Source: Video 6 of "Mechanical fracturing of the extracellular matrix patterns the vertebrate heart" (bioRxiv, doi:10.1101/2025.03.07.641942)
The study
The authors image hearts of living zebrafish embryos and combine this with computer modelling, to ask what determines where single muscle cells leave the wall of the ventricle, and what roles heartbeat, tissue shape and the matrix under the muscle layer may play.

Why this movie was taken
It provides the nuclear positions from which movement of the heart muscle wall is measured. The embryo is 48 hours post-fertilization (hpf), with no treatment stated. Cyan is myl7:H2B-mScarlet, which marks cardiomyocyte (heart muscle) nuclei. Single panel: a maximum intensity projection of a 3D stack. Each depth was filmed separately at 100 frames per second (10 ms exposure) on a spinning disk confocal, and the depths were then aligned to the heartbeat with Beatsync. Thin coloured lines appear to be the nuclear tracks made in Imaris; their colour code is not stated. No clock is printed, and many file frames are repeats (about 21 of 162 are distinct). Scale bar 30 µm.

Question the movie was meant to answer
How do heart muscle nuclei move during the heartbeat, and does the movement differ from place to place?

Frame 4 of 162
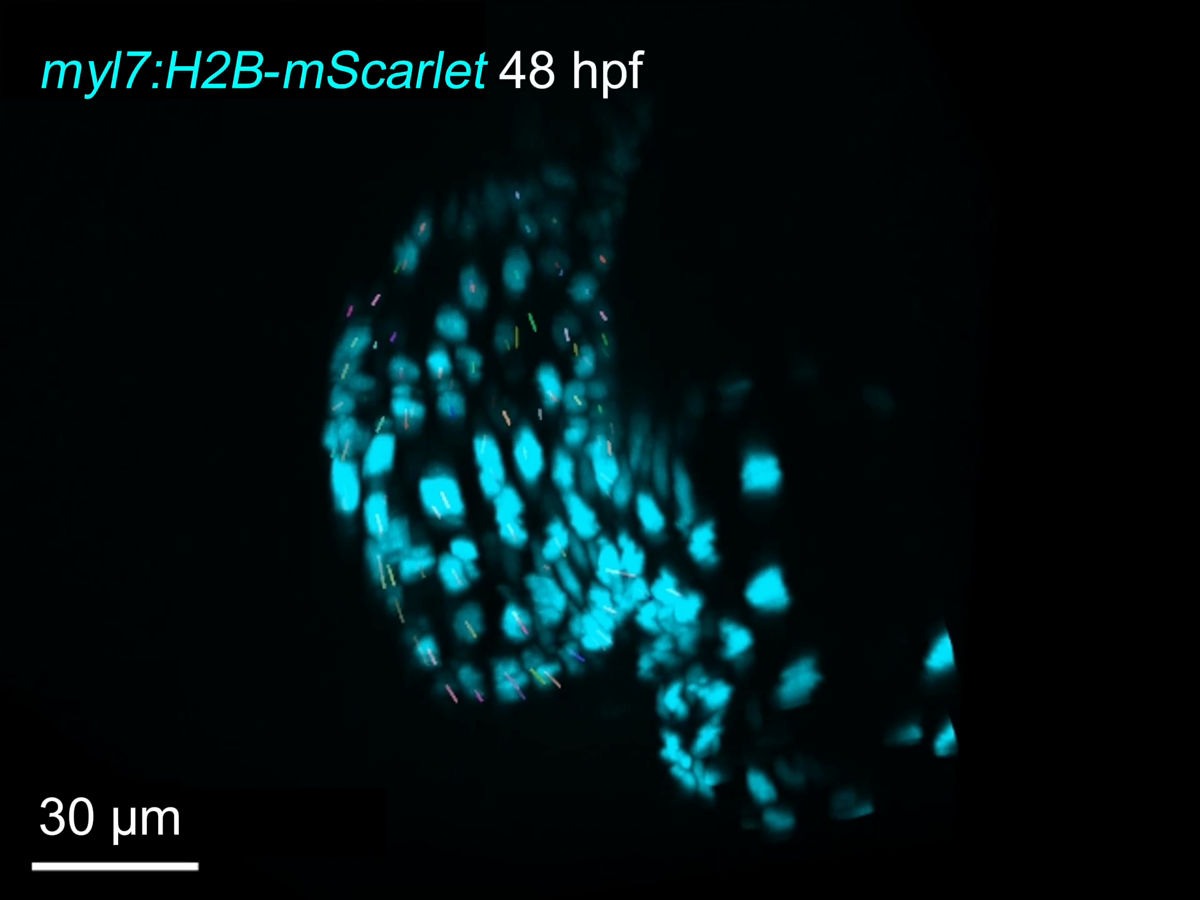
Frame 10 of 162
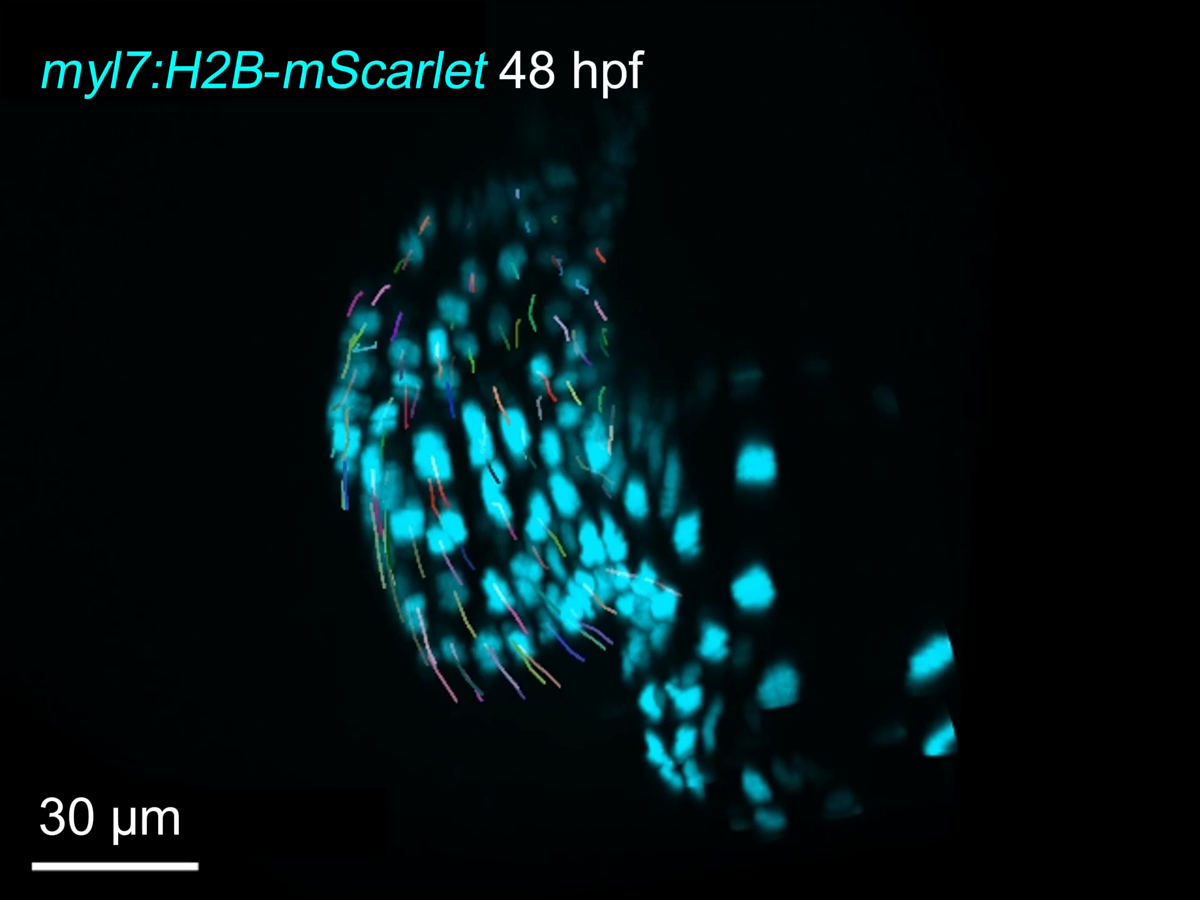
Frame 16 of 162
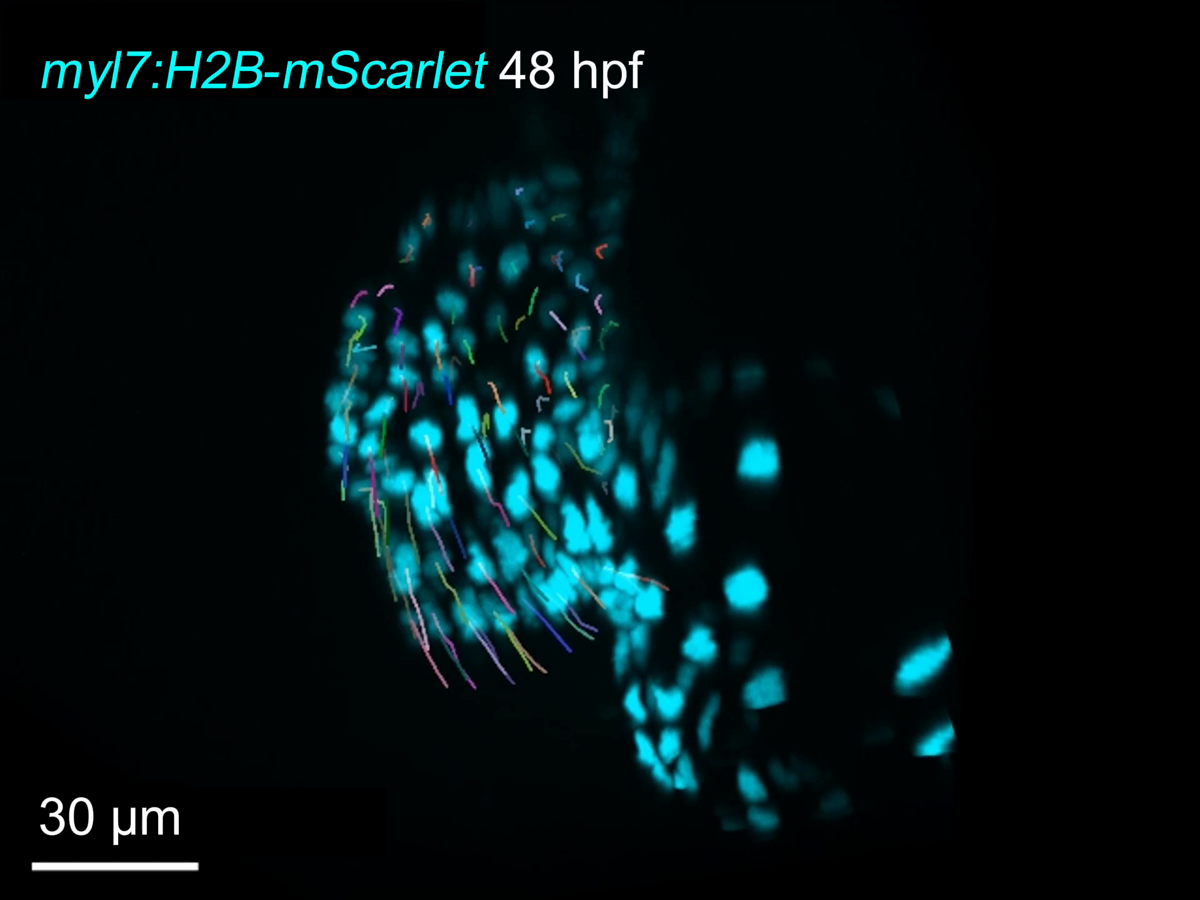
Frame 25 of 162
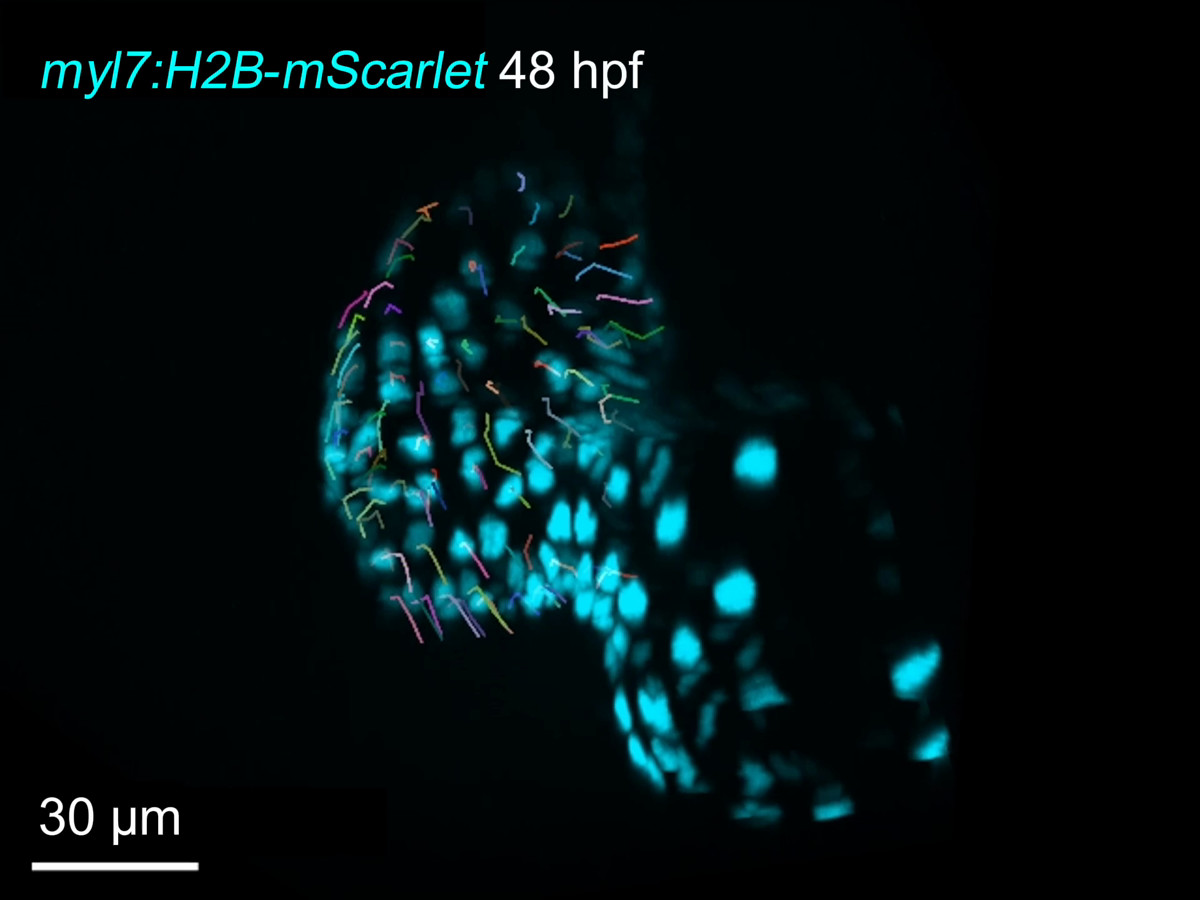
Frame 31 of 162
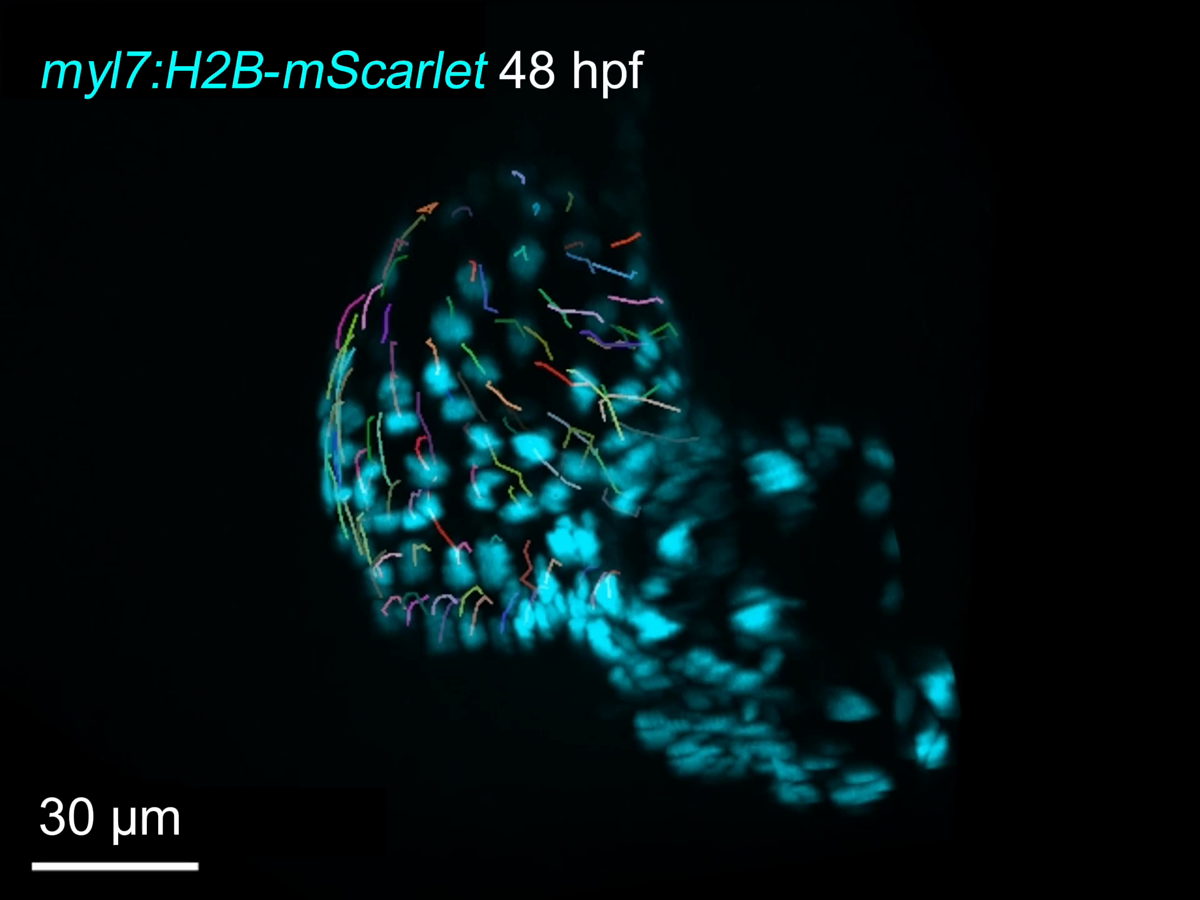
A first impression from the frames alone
Ventricular contraction seems to start at the mid/outflow end and reach the canal end last, opposite to the expected direction of excitation. Seen: at frame 49 mid-wall and outflow nuclei already move toward the outflow while canal-side nuclei are still stopping, and most of those reverse only by frame 52. In frames 4-10 spacing falls mainly in mid-chamber while the canal-side half is carried along, and it shortens clearly only by frame 16. Established: excitation enters the ventricle from the canal, so canal-side muscle should be activated early. Inference: the canal-side wall may be activated on time but held long by the contracting atrium and canal, or its tension may rise more slowly, or the outflow half may only be recoiling. Any of these would mean that mechanical order is not electrical order in this ventricle.

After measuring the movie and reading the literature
Reversed heart contraction order is not supported
In this film of one beating two-day-old zebrafish heart, the wall near the inlet canal starts to shrink well before the middle of the chamber and at nearly the same time as the outlet end, and in all six of the paper's 3D strain sequences measured the outlet end loses its stretch later than the wall further down, so there is no good evidence that contraction runs backwards.

The deciding test, 3D strain of this same heart, cannot be run from a projection. What follows is one heart in 2D, plus the authors' smoothed 3D maps of hearts that may be others.

The question was whether this 48 hpf ventricle contracts from its outflow end and reaches the atrioventricular canal last, against the known direction of excitation.

The file repeats one beat of 18 volumes. At the join nuclei jump about three times further than in neighbouring steps, so part of early contraction is probably missing. I tracked 72 ventricular nuclei. At frame 49 mid-wall and canal-side nuclei begin to reverse together (43% and 36%), the outflow third hardly moves (10%), and only the lower-left apical wall is late (0%). By frame 52, 91% of canal-side nuclei have reversed. The reported lag therefore belongs to the apical wall, not the canal side.

Motion is not shortening. At frame 49, 8 of 10 canal-side patches and 17 of 20 outflow patches have already lost more than 5% of their area, against 8 of 30 mid-wall and 1 of 11 apical patches. The mid-chamber narrowing in frames 4-10 is real, but the canal side had begun before it. Two results go the other way: the outflow third is slightly ahead of the canal side (half-fall 3.3 against 3.8 steps, ranges overlapping), and canal and apex finish last. So this movie shows no canal-to-outflow wave either. Synthetic waves of both directions were recovered correctly.

In the authors' strain movies the outflow band reaches half-fall later than a lower band in 6 of 6 sequences: 48 hpf wild type, amhc and tbx5a morphants, and 30, 36 and 42 hpf. The lowest bands at 36 and 42 hpf are contaminated by the printed label and were not used. Only one sequence is 48 hpf wild type, where the gap is about one step.

The paper does not discuss this order at 48 hpf in the passages read, but Fig. 3F and its videos plot it, and Fig. 4, S7 and S8 show related series. Methods call earlier and tbx5a beating peristaltic-like. Calcium mapping shows inflow-to-outflow activation by 52 hpf (PMC5747520).

Conclusion: a long, late sweep of the apical and canal-side wall is seen. A start at the outflow with the canal side last is not: the canal side is among the first to shorten. Why the outflow third looks early here, whether by tilt or by true early shortening that stretches the mid-wall, is untested. The authors' 3D nuclear coordinates would settle it.

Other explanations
(a) The outflow end truly shortens first in this heart. For: 17 of 20 outflow patches shortened at frame 49, slightly ahead of canal and first to finish. Against: onset and half-fall ranges overlap with the canal side; 0 of 6 3D strain sequences show it. About 0.1. (b) Both ends shorten early and the mid-wall is stretched before it contracts (mid median 1.05-1.08 at frames 46-49). For: 2D areas with and without snapping. Against: only 3 of the 6 distance/region medians rise above 1 and not in the smoothed 3D strain; tilt could do it. About 0.15. (c) Tilt or depth motion makes the outflow third seem early: it is the dim, strongly curved end of a maximum projection. Not testable without z. About 0.5 as a contributor, compatible with the main reading. (d) Canal-side wall activated on time but held long by the atrium or canal. For: late second phase, frames 16-22. Against: 8 of 10 patches already shortened at frame 49. About 0.1 as the cause of a late onset.

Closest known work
Nearest: PMC5747520 (opened at passages), cell-accurate calcium mapping in electro-mechanically uncoupled zebrafish hearts: excitation begins at the inflow and travels ring-like along the midline, peristaltic at 36 hpf, fast by 52 hpf. Same: organ, stage, and the order of strain loss in the source's 3D maps. Differs: calcium, no shortening. PMC13312083 (opened at passages): nuclear area ratio larger at outflow (about 1.95) than inflow (about 1.6) at 4 dpf; amplitude, with no onset order in the passages read. PMC10283270 (opened at passages): nuclear tracking at 3-7 dpf, no onset order in the passages read. PMC8284633 found by search, not opened. Nothing is left as new from the reversed-order claim; only the unproven mid-wall stretch remains.

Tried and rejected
Order from displacement alone: confounded with translation. Tracking without snapping and a smaller neighbourhood (35 px, canal n=5): same early canal and late mid. Synthetic waves in both directions: recovered, so the pipeline is not blind to an outflow-first wave of that size. My first band analysis of the younger hearts gave a 36 hpf bottom band falling last (17.0) and an ambiguous 42 hpf bottom band (80% fall at 17.4), which spoke against the reading. Time series show a constant 0.64 there, which fits the printed stage label inside my box when the tissue is dark, so those bands are dropped and the third band is used. Matching Video 6 to the Video 7 heart by frame count and filling speed: inconclusive. Delays in ms: not given; 18 volumes at 10 ms would mean about 330 bpm against roughly 100 bpm in Fig. S7H, so the time step is uncertain.

